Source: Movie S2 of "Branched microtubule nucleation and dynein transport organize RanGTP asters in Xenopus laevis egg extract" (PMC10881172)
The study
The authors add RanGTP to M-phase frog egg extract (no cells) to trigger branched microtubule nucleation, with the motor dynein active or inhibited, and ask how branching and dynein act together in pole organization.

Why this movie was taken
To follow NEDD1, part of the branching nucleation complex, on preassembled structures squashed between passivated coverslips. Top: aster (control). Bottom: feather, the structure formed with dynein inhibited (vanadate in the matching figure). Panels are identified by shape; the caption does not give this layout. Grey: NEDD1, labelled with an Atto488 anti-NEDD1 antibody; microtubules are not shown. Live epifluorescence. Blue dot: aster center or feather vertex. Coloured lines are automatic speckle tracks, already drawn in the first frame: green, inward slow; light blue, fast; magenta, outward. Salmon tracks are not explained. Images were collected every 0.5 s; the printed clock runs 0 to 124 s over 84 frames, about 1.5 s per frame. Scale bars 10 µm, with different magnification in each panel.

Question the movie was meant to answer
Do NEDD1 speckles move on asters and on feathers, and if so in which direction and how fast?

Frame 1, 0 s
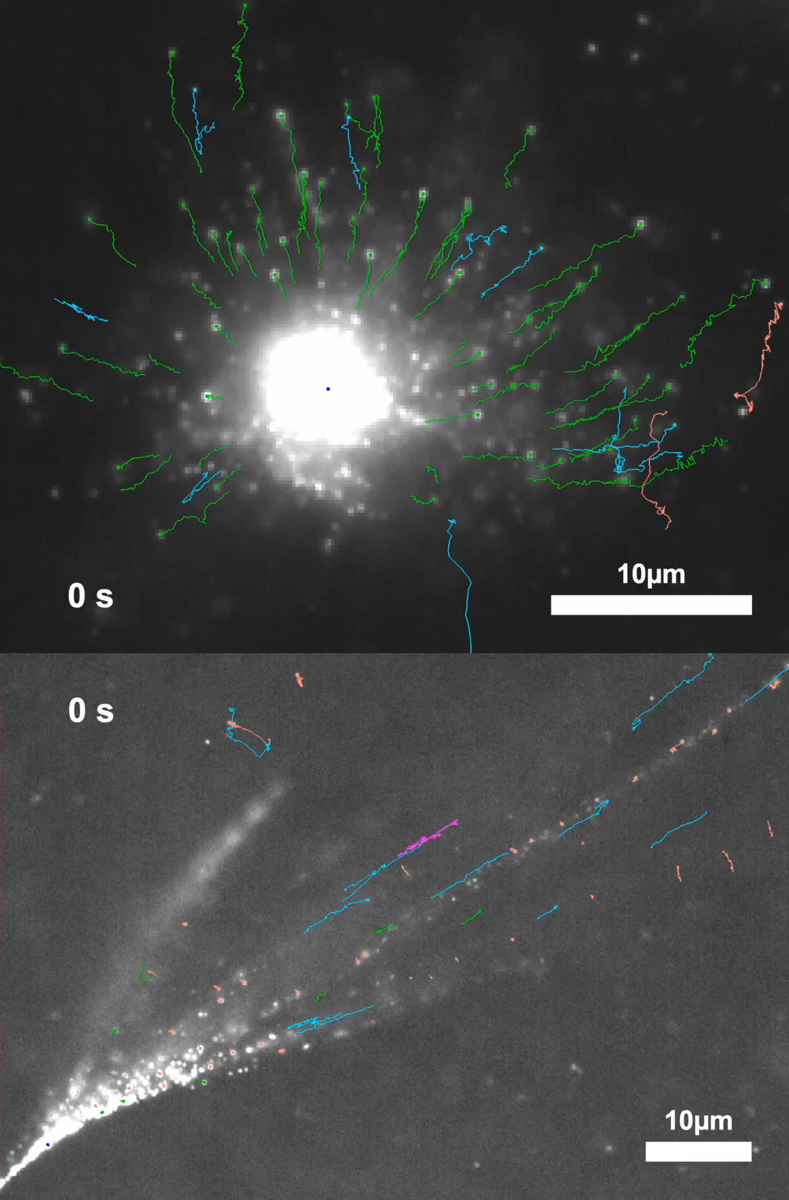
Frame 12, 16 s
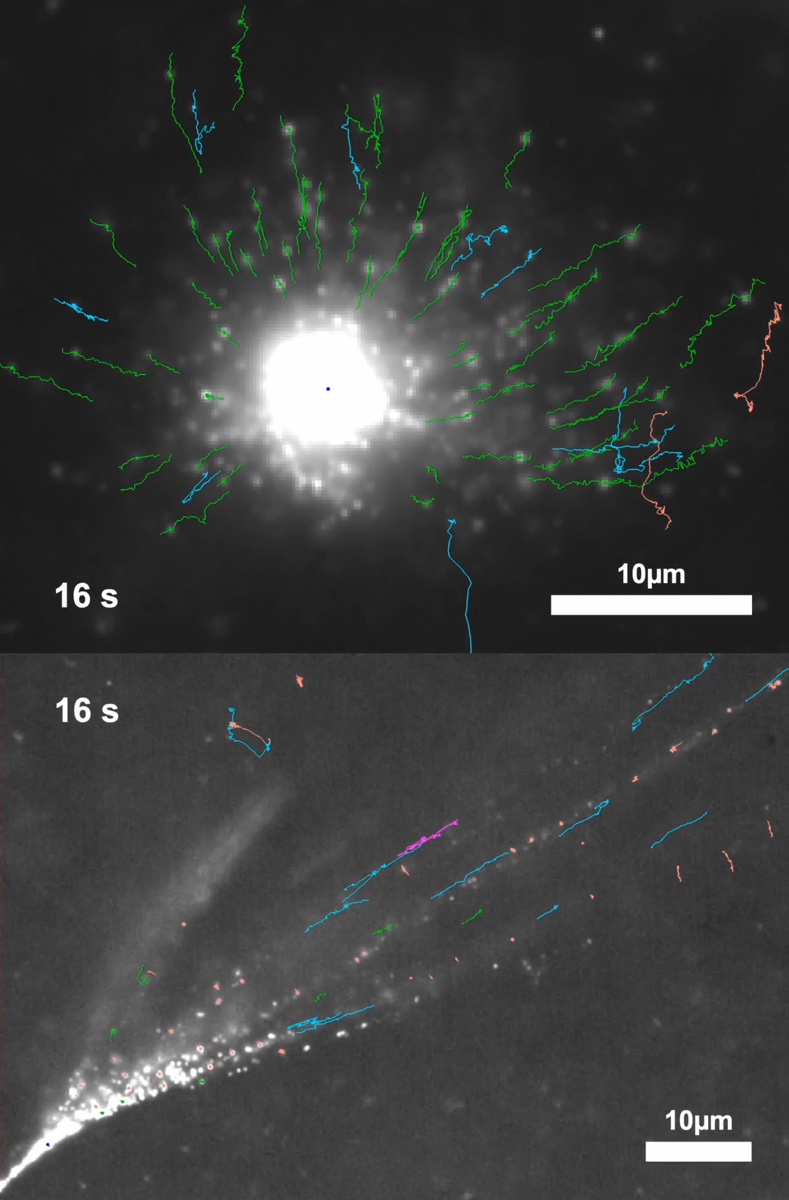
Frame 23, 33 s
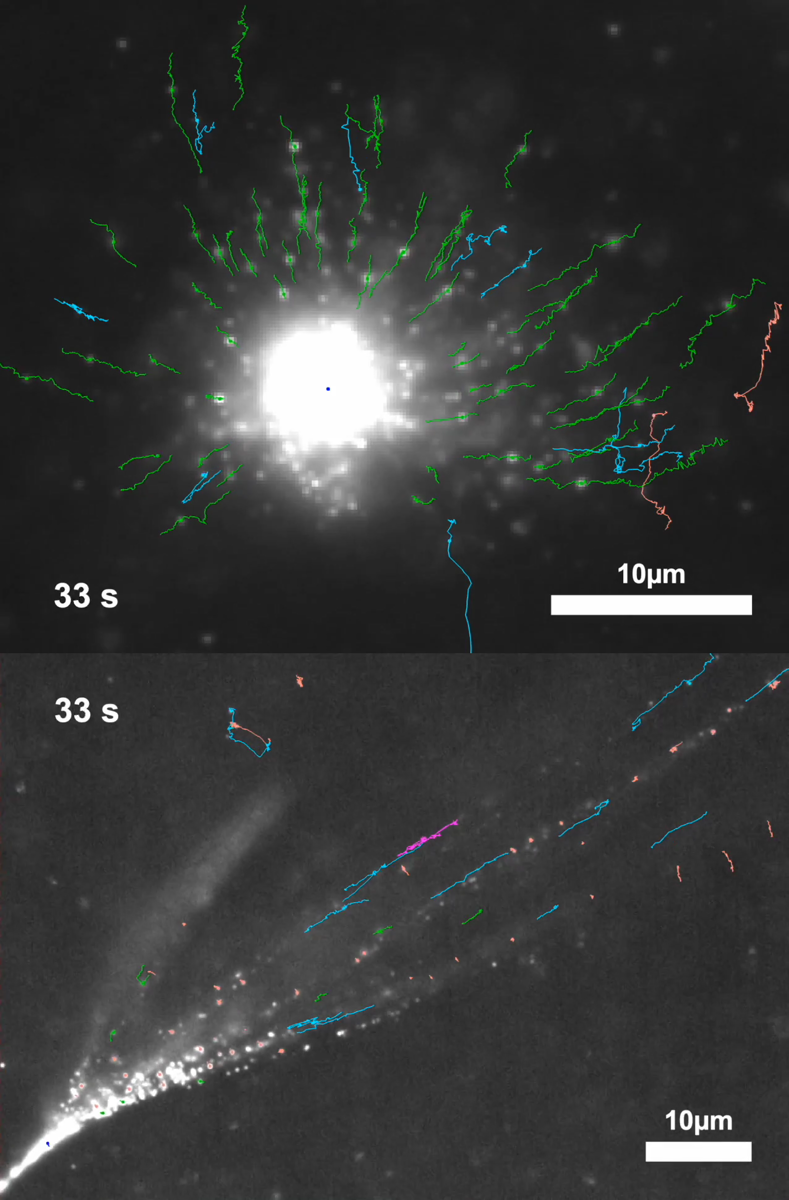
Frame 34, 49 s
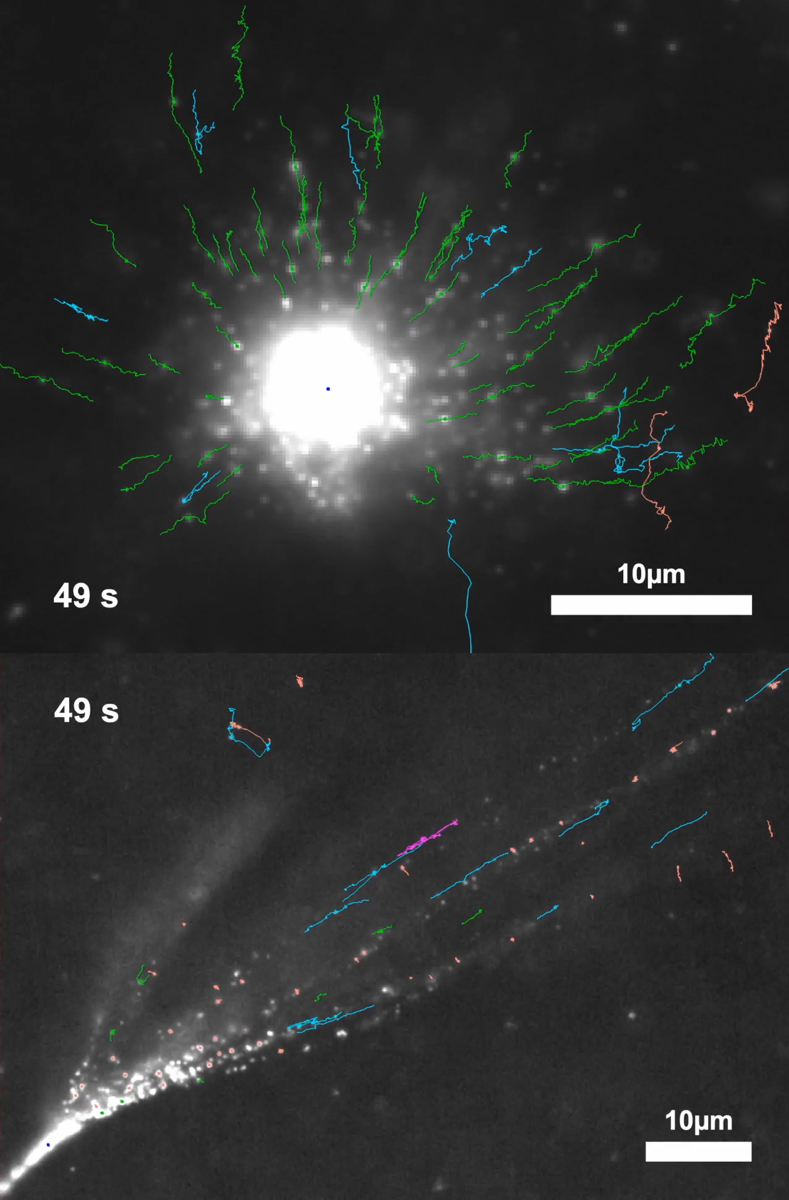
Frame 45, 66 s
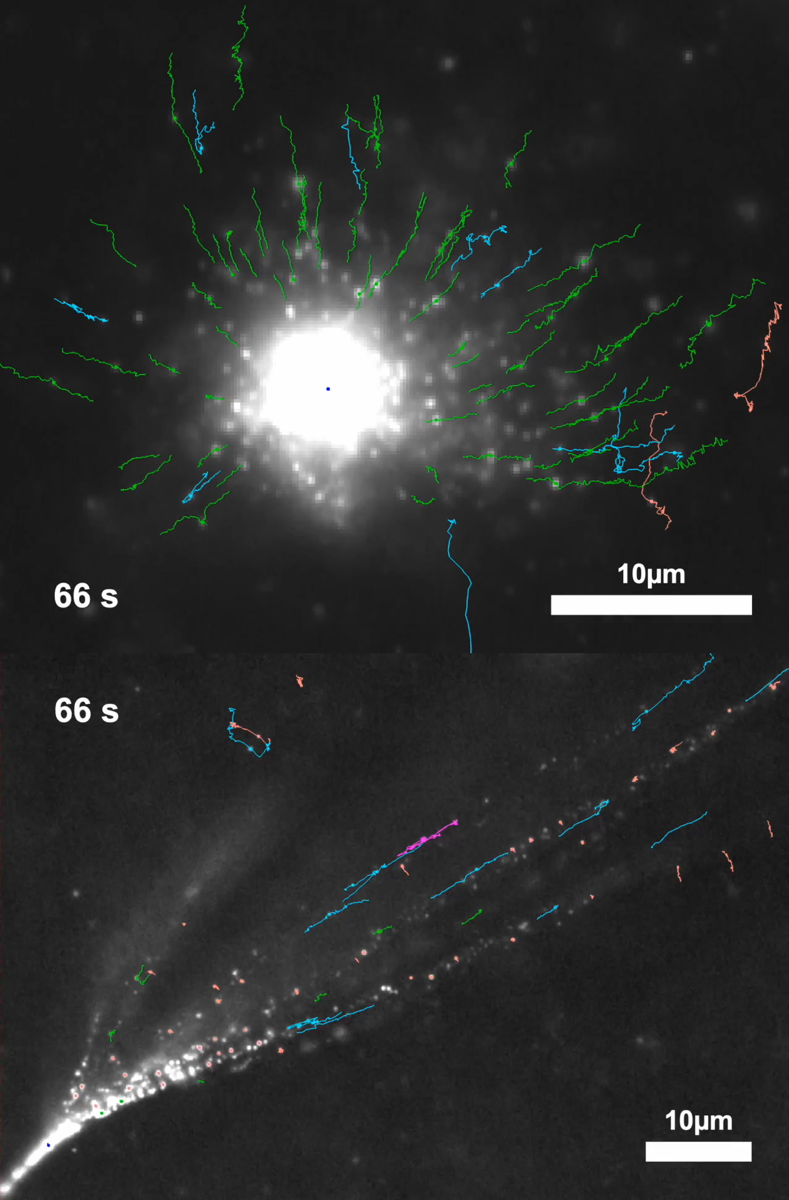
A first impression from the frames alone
Fast-run tracks lie only on the outer part of the feather and none enters the dense vertex zone. Seen: every light-blue track drawn on the bundles begins and ends beyond roughly 25 µm from the marked vertex, while the proximal zone holds almost only stationary puncta. The lower-bundle runner ends its visible run at about 27 µm. Inference: densely docked NEDD1, branch points or crosslinkers may block motor-carried particles, making a traffic boundary that limits delivery to the pole even when a motor is active. The simpler alternative is that linking fails where speckles are crowded.

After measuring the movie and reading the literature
Missing inner fast tracks mostly reflect tracking limits
On one feather the software drew no fast NEDD1 tracks within 25 µm of the tip, but the images show at least two particles gliding inward there, and simulated runners are nearly always lost in the crowded part, so a traffic barrier is not shown.

When dynein is inhibited, branched microtubules in frog egg extract form a feather on which NEDD1 speckles are nearly still. A few make fast runs. The first reader noticed that every fast track drawn lies beyond about 25 µm from the vertex, and suggested that crowded NEDD1 or branch points block traffic to the pole.

First, what could not be tested: there is one suitable feather, no sparse labelling, and no access to the authors' tracker. Movie S3 is too slow and Movie S4 too small.

The drawing is as described. None of 19 track groups inside 25 µm is fast or outward, against 10 of 35 outside; the nearest begins at 25.4 µm. The lines are tracker output, however, not the particles.

In kymographs made from the images, two undrawn speckles run inward inside the supposed boundary, both on the sparse upper bundle: 22.1 to 18.9 µm at about 0.43 µm/s, and 18.3 to 16.9 µm at about 0.19 µm/s. Both can be followed by eye. So distance alone does not stop particles on that bundle. No confirmed run was seen on the dense lower or middle bundle inside 25 µm.

The reader's own proposed test was to add simulated runners. With a simple spot-and-link tracker, 0-3% were recovered on the crowded lower bundle at 10-25 µm, whatever their brightness, against 63-87% at 40-50 µm. A tracker of this kind would therefore draw the same empty zone even if runners entered it. This is not the authors' program, and it missed many real runs elsewhere.

One result goes the other way. A detector told where the bundle lies recovers bright simulated runners almost everywhere, and I saw no clear bright streak in the dense axis. The sparse bundle also shows more movement beyond 30 µm than inside 25. Bright runs may truly be rarer near the vertex. Two lower-bundle runners paused at 27.5 and near 25.4 µm, the second still there at the end, but pauses occur far out too.

The paper already gives the main reason: tracking failed near the bright tip, tracks represent distal regions, and doubtful links were removed by hand. It mentions occasional fast, short movements on feathers without mapping them. Its average NEDD1 profile declines gradually to 30 µm with no step, and Figure 3C shows a late streak roughly where my second run is.

Seen: the empty zone in the drawn tracks, two runs inside it, and poor recovery there. Untested: why those runs were not drawn, what moves them, and whether the dense axis blocks particles (about 10%).

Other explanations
1. General traffic boundary about 25 µm from the vertex (about 4%). For: 0 of 19 drawn components inside are fast; one lower-bundle runner pauses at 27.5 and one near 25.4 µm. Against: 2 runs inside it; pauses also occur far out, at about 35-42 and 69 µm; the second pause is cut off by the movie end; the paper's average NEDD1 profile on 50 feather profiles falls gradually to 30 µm, with no step at 25 (Fig. 2B).
2. Block confined to the dense lower/middle axis (about 10%). For: 0 confirmed runs there inside 25 µm, although bright ones should show in kymographs. Against: no run was seen to arrive and stop at dense puncta; fainter ones are mostly undetectable; one feather.
3. Fewer runs near the vertex for another reason, such as fewer free landing sites, plus small numbers (about 6%). For: more movement beyond 30 µm on the upper bundle. Against: detection differs too much with position to compare rates.

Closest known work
PMC10881172 (opened): the nearest; same movie, reports occasional fast runs on feathers and the tracking failure near the dense tip. Left as new: only that two undrawn runs occur 17-22 µm from the vertex, and measured recall by position; both are small technical additions.
PMC7759381 (opened, passages): in frog egg extract asters organelles burst inward at the periphery then mostly halt inside, while dynein-coated beads reach the center. Similar picture; differs in interphase asters, organelles and active dynein.
PMC6519983 (abstract only): branches arise preferentially near minus ends of existing microtubules; not about transport.
PMC5234080 (abstract only): single molecules often cannot be resolved in cells at high density; the general form of the limit.

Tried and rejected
A first injection script gave no output; replaced by a check. Counting real runs near the vertex with the kymograph detector was rejected: inward and outward hits were similar in number (lower 10-15 µm, 2 in and 3 out). Run counts from the spot-and-link tracker were not used as rates: it missed Run 1 and most of the drawn fast tracks, and found 17 directed runs off the bundles, so it has both misses and background. The idea that crowding alone sets recall was dropped (upper bundle 25-30 µm is low). Movie S3 kymographs after drift correction show slow lines and a few distal jumps; too coarse to test. Local-maximum puncta counts per 5 µm peak at 26 in 15-20 µm, but blurred puncta merge near the vertex, so they were not used as density.

